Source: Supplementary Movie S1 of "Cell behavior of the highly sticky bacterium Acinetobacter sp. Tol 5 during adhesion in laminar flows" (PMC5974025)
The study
The authors pump suspensions of Acinetobacter sp. Tol 5, a bacterium already known to stick to surfaces and autoagglutinate through its surface nanofiber protein AtaA, through glass flow cells and examine how its cells behave and adhere at different shear stresses.

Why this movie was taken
To watch adhesion directly at one shear stress, 7.57 mN/m². The text implies wild-type Tol 5. Resting cells (OD660 0.2, in medium without carbon or nitrogen sources, so growth can be ignored) were sonicated to break up clumps, then flowed through a square glass tube 1 mm across inside. The view is the bottom inner surface under a digital microscope; a single panel, transmitted-light appearance, with no fluorescent marker described. Flow runs left to right in the paper's still figures; the direction is not stated separately for this movie. The printed label "0.25 × Speed" indicates slowed playback. No clock or scale bar is visible in the frames supplied, and the start time within the run is not given.

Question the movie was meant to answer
How does material carried by the flow behave near the bottom surface and near material already attached there, and does the attached material change over time?

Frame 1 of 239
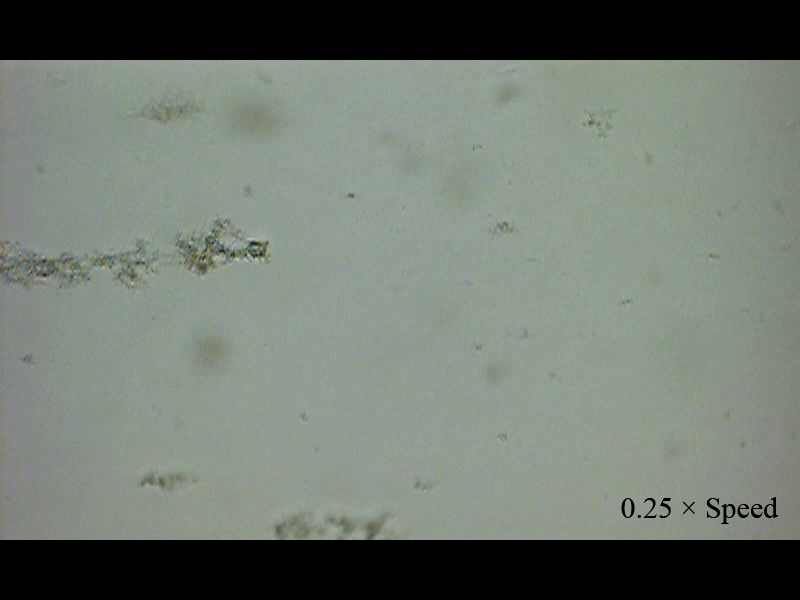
Acinetobacter sp. Tol 5 cells are being carried through a glass tube whose floor they can stick to. Earlier work shows that each cell bears AtaA nanofibers, trimeric adhesins that grip many kinds of surface and also bind AtaA on neighbouring cells, so one molecule drives both adhesion and clumping. Acinetobacter lack flagella, so flow and sedimentation, rather than swimming, should bring them to the glass. Shear is low here, and resting cells in nutrient-free medium should not multiply, so any increase in attached material has to come from capture. The movie tests whether passing cells and clumps stick to bare glass or to material already there, and whether that material then holds, rearranges or breaks away.

Clumps are already present despite the earlier sonication, which suggests that cells have re-aggregated, though incomplete dispersal is possible. The largest is a ragged, open chain of clusters ending in a denser tip, joined by thin bridges and drawn out along the tube axis, as expected if flow shapes its growth or stretches it. Tiny specks are probably single cells or small groups, while blurred bodies are probably clumps suspended above the focused floor. Much of the glass remains bare. One frame cannot show which pieces are anchored and which are drifting.

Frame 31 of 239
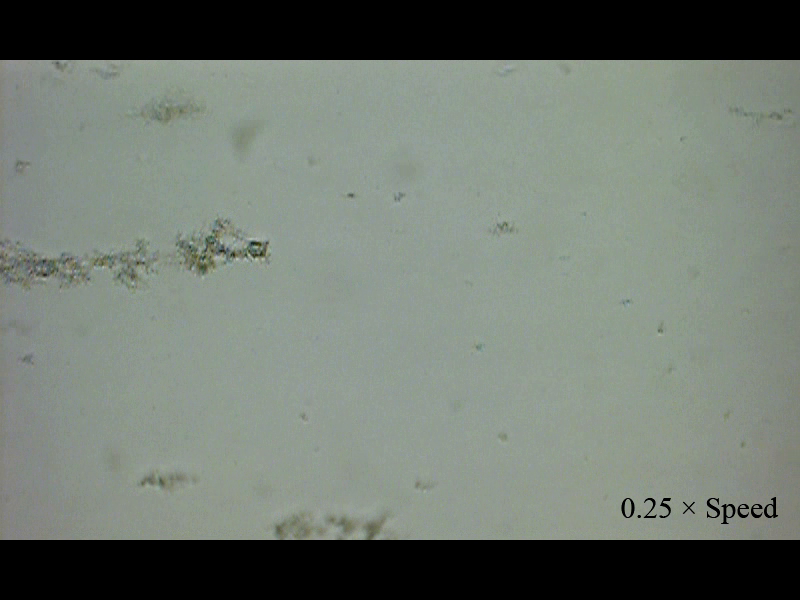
The cells on the glass are now separable from those in transit, and nothing passing is seen to be captured. The large chain and the smaller clumps near it keep their position and shape, so their hold, presumably AtaA-mediated, withstands this shear. The dense tip of the chain points downstream.

Blurred clumps sweep past several times faster than sharply focused drifters, as laminar flow predicts: velocity falls toward the wall, so the slow ones travel close to the floor without being anchored. One small group drifts right up to a fixed speck, appears to merge with it briefly, then continues downstream. Sticky surfaces therefore do not guarantee capture; it may have passed just above, or made too few or too brief bonds.

Farther downstream, a drifting cluster changes from compact to a long, loose strand along the flow. It is probably flexible and drawn out by the velocity gradient, though tumbling would also change its outline.

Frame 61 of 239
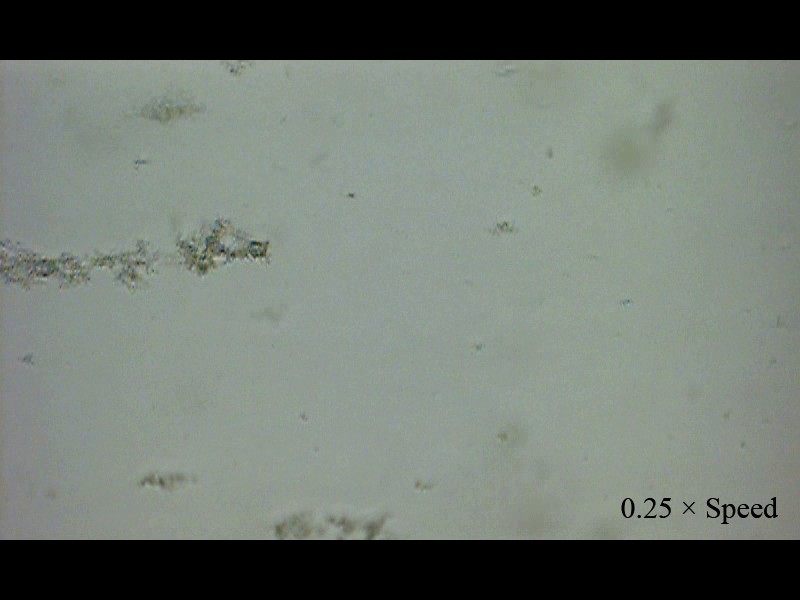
The attached Tol 5 chain keeps holding, and a possible capture is now under way at its head. Two slightly blurred pieces, probably clumps just above the floor, drift along the chain from upstream. By now the leading piece overlaps the head's upper branch, which looks fuller, while the other trails just behind. If AtaA on both surfaces makes contact, the chain could gain material without growth. So far, though, overlap cannot be told from passage overhead, and the trailing piece has not slowed clearly.

Elsewhere, contact appears to be limited by the flow path. A small, sharply focused group slides past a fixed clump without touching it and changes outline as it goes, consistent with tumbling near the wall. A blurred clump travels about three times farther in the same interval. Blurred drifters at many positions speed up and slow down together by only about 6%, roughly once every 29 frames, probably a gentle pump pulse; no drifter lurches as though it had let go of the glass. The downstream strand has left the field without attaching here.

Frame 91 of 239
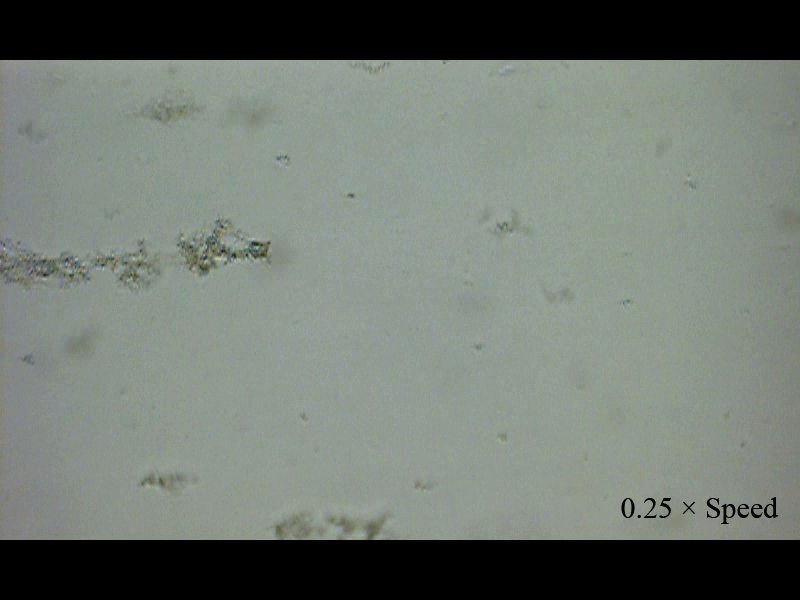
The possible capture at the chain's head did not last: both pieces continue past its tip at an undiminished pace, so the fuller look of the upper branch was overlap. They now flank a small attached clump farther downstream, their next potential contact, but have not been seen to stop. Their slight blur suggests they travel just above the floor, perhaps beyond the reach of AtaA on the attached cells. Faster, blurrier clumps cross over two other attached clumps with no retention or dislodgement.

The chain does not shed, but it begins to yield. Its last cluster and its head ease downstream by less than a small speck's width, while its upstream end and the separate attached clumps stay fixed. Drag is therefore probably stretching or straightening the flexible downstream part before anything has been caught. The last cluster also looks fuller on its downstream side, but a small piece is sliding alongside, so gain is unproven. A sharp, slow drifter changes from rod-like to V-shaped, probably by tumbling in near-wall shear.

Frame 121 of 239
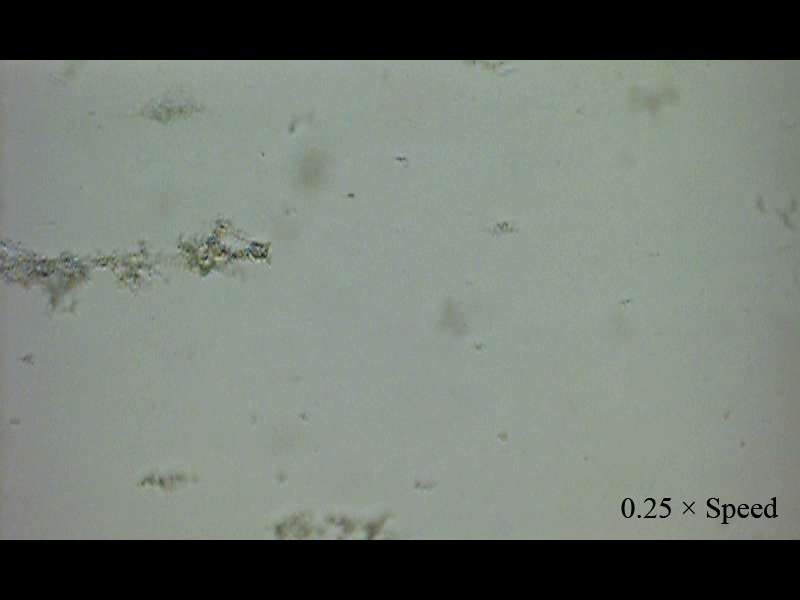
Tol 5's chain makes its first clear capture. The small piece that was sliding along the last cluster crosses the gap and runs beneath the head, where one end stops while its free end swings round to point downstream. It then stays beneath the neck while nearby drifters move on. Drag should turn a body held at one end in just this way, so AtaA probably holds it, although snagging in the ragged surface could contribute.

A larger candidate follows: a ragged clump arrives from upstream and slides along the flank of the chain's upstream end. It looks only slightly blurred and moves more slowly than the two pieces that flanked the downstream clump, so it is probably nearer the floor, perhaps partly in flow slowed by the chain. Slow travel gives AtaA fibres more chance to bond, but the clump keeps a steady pace, and the thicker look there is overlap, not yet proven capture.

Other encounters end without visible retention. The flanking pieces move on almost to the field's downstream edge, and a small group passes the head's upper branch.

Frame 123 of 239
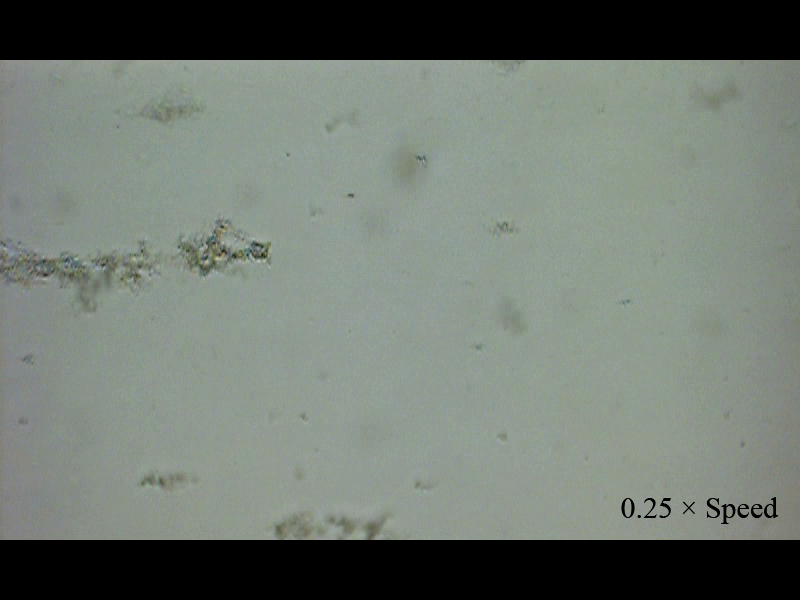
The large clump is still travelling, so Tol 5's chain has not yet captured it. The clump moves steadily along the chain's flank, from beside the upstream cluster into the gap before the next one. The upstream cluster thins again as it passes, confirming that the thickening there was overlap. The clump keeps about the same pace as small, sharp drifters near the floor, so no bond appears strong enough to brake it, though brief AtaA contacts cannot be excluded. Its outline narrows, probably through tilting or partial overlap. A blurred clump overtakes a sharp drifter about five times faster, again fitting the near-wall velocity gradient.

The small piece beneath the head's neck does not move while everything drifting nearby does, so its capture is holding. The rest of the chain keeps its shape.

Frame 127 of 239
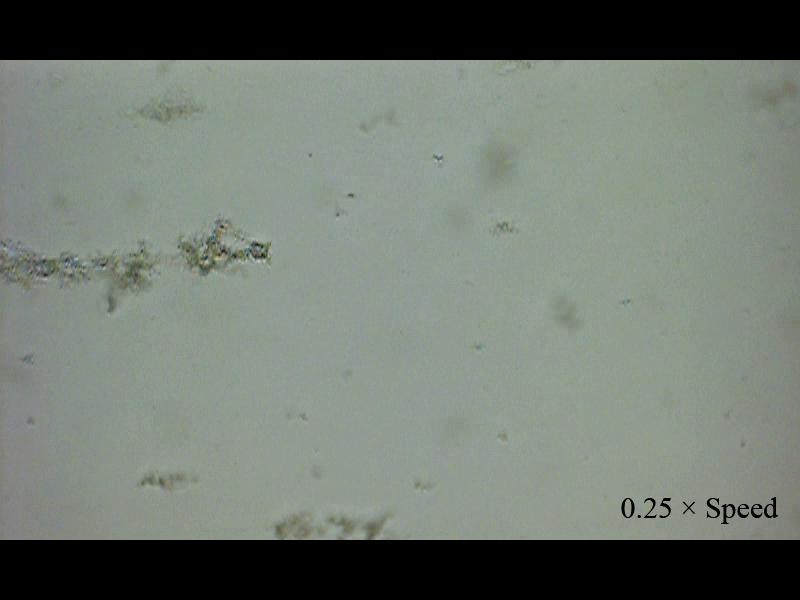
The large clump of Tol 5 cells now overlaps the last cluster before the chain's gap, its closest encounter yet, but nothing shows that AtaA has caught it. The cluster looks denser, while the clump's trailing lobe, still hanging off the chain's flank, has advanced at least as far as free drifters near the floor. A load-bearing bond should stop the clump or swing it around the contact point; neither is evident. It probably slides past or just above the cluster, making few or no lasting bonds.

A small drifting group has come alongside an attached speck downstream of the head without touching it visibly, another chance for capture that depends on the flow path. A sharp drifter changes from zigzag to V-shaped, again suggesting tumbling in near-wall shear.

The small piece captured beneath the head's neck remains in place, aligned with the flow, as expected if its bonds carry the drag on it.

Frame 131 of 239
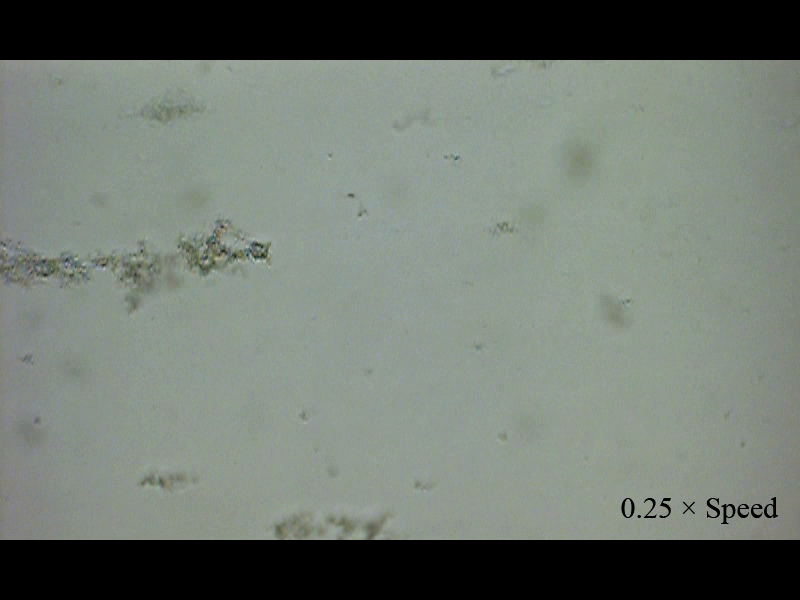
The large clump of Tol 5 cells is getting past the chain's last cluster without being held. Its leading part now emerges into the gap before the head, and its trailing lobe has advanced at least as far as free specks drifting near the floor. AtaA bonds strong enough to anchor it should have slowed the lobe or pivoted the clump around it. The front is blurrier than the lobe, so the clump probably spans several depths, with its front raised and its rear closer to the attached cells. Brief or weak contacts remain possible, and the head is its next obstacle.

Elsewhere, the small group drifts past the attached speck downstream of the head at an unchanged pace, so that near encounter also ends without capture. A much faster blurred clump crosses over an attached clump farther downstream, which neither gains nor loses visible material. The sharp V-shaped drifter lengthens along the flow, again consistent with tumbling. The chain and the small piece captured beneath its neck hold their positions.

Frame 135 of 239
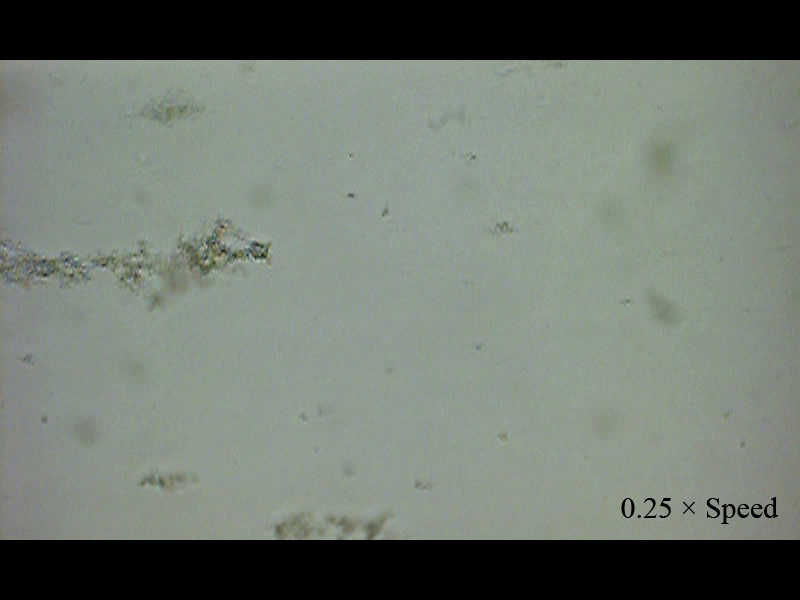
The large clump of Tol 5 cells has cleared the chain's last cluster and now fills the gap, its front overlapping the upstream base of the head. That cluster regains its thinner outline, so no substantial piece was left behind, though a few cells could go unnoticed. The trailing lobe again travels at least as far as small free drifters near the floor, without visible swinging or stretching. AtaA has therefore formed no evident load-bearing bond, and the denser head is the next test.

Attached specks withstand close traffic. One downstream of the head stays put as the small group moves away, and another stays when an overlapping blurred clump moves on. That clump covers about twice the distance of the near-floor drifters, so it was probably too high to touch the speck.

The drifter that had lengthened is compact again, favouring tumbling over lasting stretch. The chain and the small piece captured beneath its neck remain in place.

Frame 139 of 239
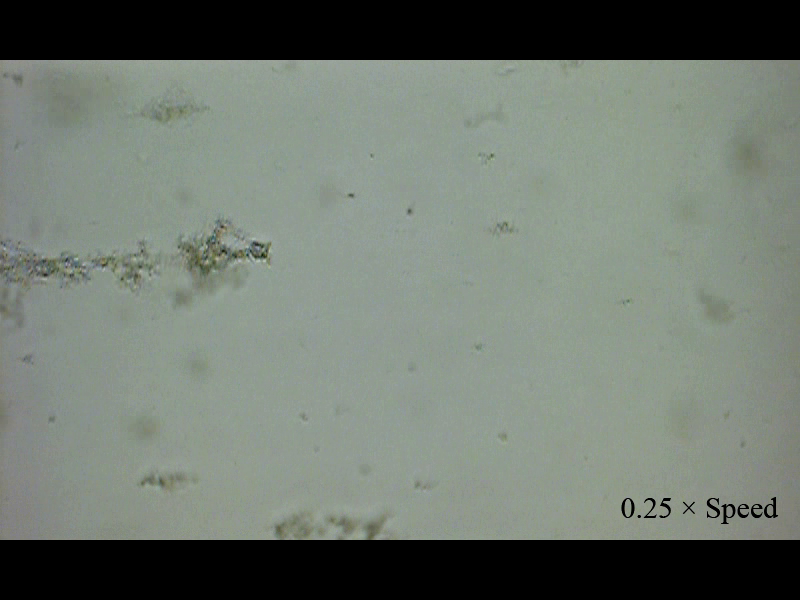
The large clump of Tol 5 cells is now passing the chain's head, still without evidence that AtaA is holding it back. The gap before the head has cleared and the clump's body lies along the head's flank, mostly beside rather than across its dense core. Its trailing lobe has advanced farther than small near-floor drifters did, with no pivoting or drawn-out tether. The clump probably slides past at a slightly higher level, making few or no load-bearing bonds. Its body now covers the small piece captured beneath the neck, bringing the two close enough to bond if they lie at the same height.

Blurrier clumps travel two to three times as far, while one small speck upstream creeps only about a third as far as typical near-floor drifters. That speck may be extremely close to the glass or briefly slowed by weak contacts. The small group that passed the attached speck now looks like a compact dot, consistent with turning end-on, while the former V-shaped drifter opens out again. The chain and attached specks hold.

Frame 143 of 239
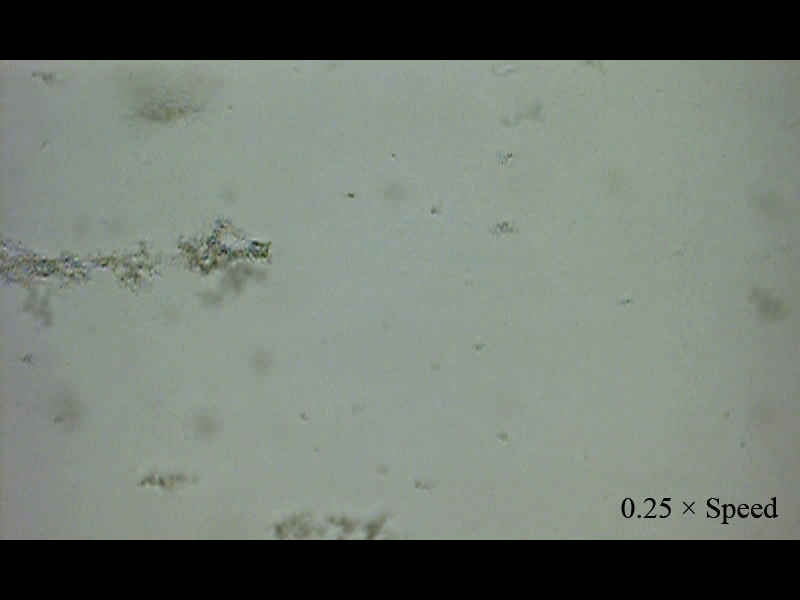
The large clump of Tol 5 cells is sliding free of the chain's head, so AtaA seems not yet to have formed an anchoring bond. The clump has left the head's broad upstream part and now lies beneath the neck and tip. Its rear lobe has advanced farther than small near-floor drifters and has drawn closer to the body. A tether would have held something back or stretched it; this shortening suggests tilting or tumbling. The clump is blurred while the head is sharp, favouring passage at a different height. It still covers the small piece captured beneath the neck, so contact between the two cannot be judged.

A second blurred clump follows along the chain's upstream flank at about the pace the large clump kept before reaching the head, another possible contact. A large, fast clump crosses over an attached clump upstream, making it look fuller by overlap. The slow speck still appears to creep, consistent with near-wall drag or weak, transient contacts. The chain holds its shape.

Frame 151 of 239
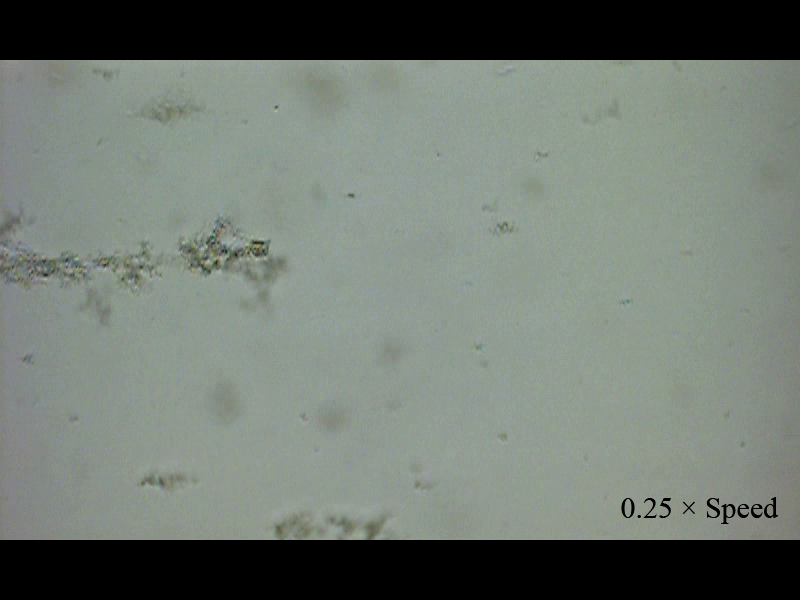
The large clump of Tol 5 cells is slowing at the chain's head, the first sign that it touches something. Its body loses about half its pace as it rounds the tip, although the second clump keeps going, so the flow itself has not slackened. Its rear lobe keeps moving while its front lags, so the clump shortens along the flow and the lobe hangs more steeply below the tip. The head's dense tip begins to shift sideways at the same time, away from the clump, which suggests that force passes between them. AtaA could be holding the front, perhaps through the small piece caught earlier beneath the neck, but overlap hides the contact. Only a front that stays put would show capture.

The second clump slides along the chain's flank nearly twice as fast as small sharp drifters and without evident braking. The attached clump upstream thins again as the fast clump moves off, confirming overlap. Three small drifters come beside attached specks, with no capture visible. The slow speck still creeps at about a third of near-floor pace, so it is not firmly anchored.

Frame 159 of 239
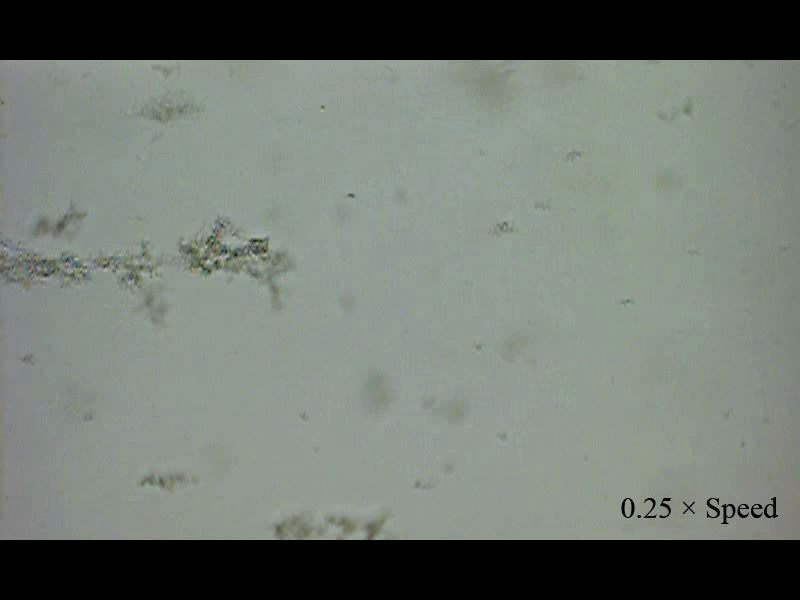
The large clump of Tol 5 cells is now being braked at the chain's head, strengthening last time's hint of capture. Its front hardly moves beyond the head's tip, while the rear lobe keeps swinging downstream until it hangs almost straight below the front. Even the lobe covers only about half to two-thirds of the distance of nearby small drifters, and little more than a third of that covered by the similarly blurred second clump. Drag is therefore probably turning the clump around a contact near its front, where many AtaA bonds could share the load. Tumbling alone would explain the rotation, but not such slowing of the whole clump. The hold could still be temporary. The small piece caught earlier lies beneath the neck where the clump slows, so it may be part of the catching site.

The head yields to the contact: its dense tip shifts farther sideways toward the upper branch, while separate attached clumps stay fixed.

The second clump slides unbraked to the underside of the last cluster before the gap, and a third follows along the opposite flank. A small group passes an attached speck without capture, so retention remains selective.

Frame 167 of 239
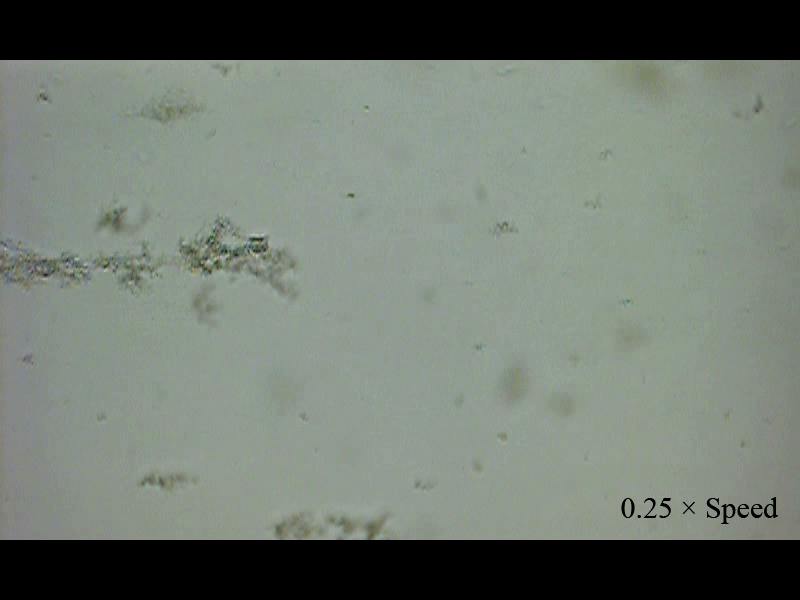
Tol 5's chain now appears to have caught the large clump, a much bigger gain than the small piece before it. The clump's front stays just beyond the tip while its rear lobe swings from hanging across the flow to slanting downstream. The lobe slows as it turns, covering much less ground in the second half of the interval than in the first, and ends well behind nearby free drifters. That is what drag would do to a body hinged at one end, and it argues further against free tumbling. AtaA on both partners probably forms the hinge, although entanglement of the ragged clusters could contribute. Whether this hold lasts is still unknown.

The older chain bears the extra drag but bends. The head's dense tip keeps moving sideways, now by about a quarter of its own width since the clump reached it, and narrows the open space below the upper branch. The clump probably pushes or levers the flexible tip aside as it turns. The second clump passes below the gap and under the head's upstream part, separated from it and unbraked. The third travels just as fast along the opposite flank, its outline curling, probably by tumbling. Capture thus still seems to require close contact.

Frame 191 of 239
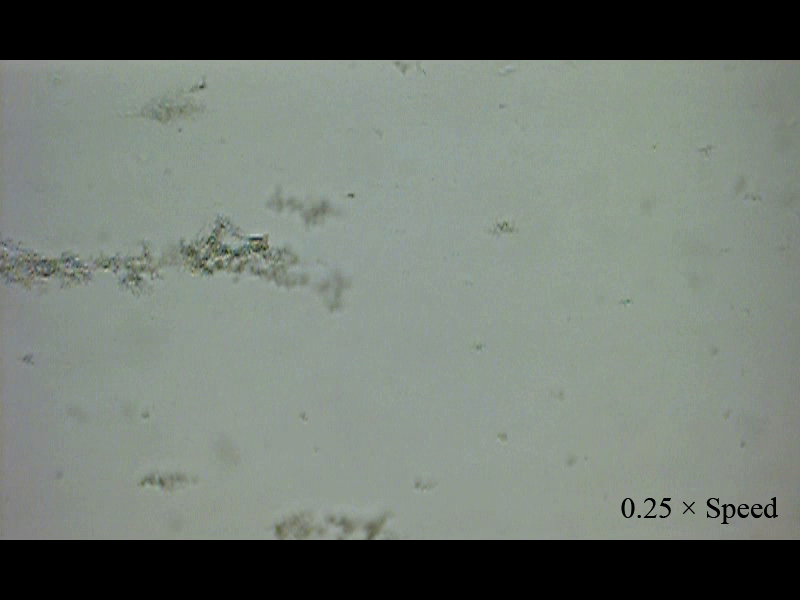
Tol 5's chain is growing by successive capture: the large clump stays at the head, and it now appears to catch the second clump in turn. The held clump's free lobe swings closer to the flow axis and settles into a downstream tail, supporting a hinge that bears load. The second clump passes beneath the head unbraked, then meets this tail. It keeps its pace briefly after contact, then nearly stops beyond the tail's end while the third clump travels on. A barely visible link joins the two, so AtaA bonds or tangled cells are probably pulling taut and transferring drag back to the head. Final release cannot be excluded.

The second clump's late braking shows that captured material can create a new catching site downstream. Such additions would lengthen the chain along the flow without growth. The third clump overlaps the upper branch but leaves without evident braking, so overlap alone is still not capture. The head's tip pauses in its sideways shift, and the last cluster and head base creep only slightly farther downstream, so the older chain yields little more as this load arrives.

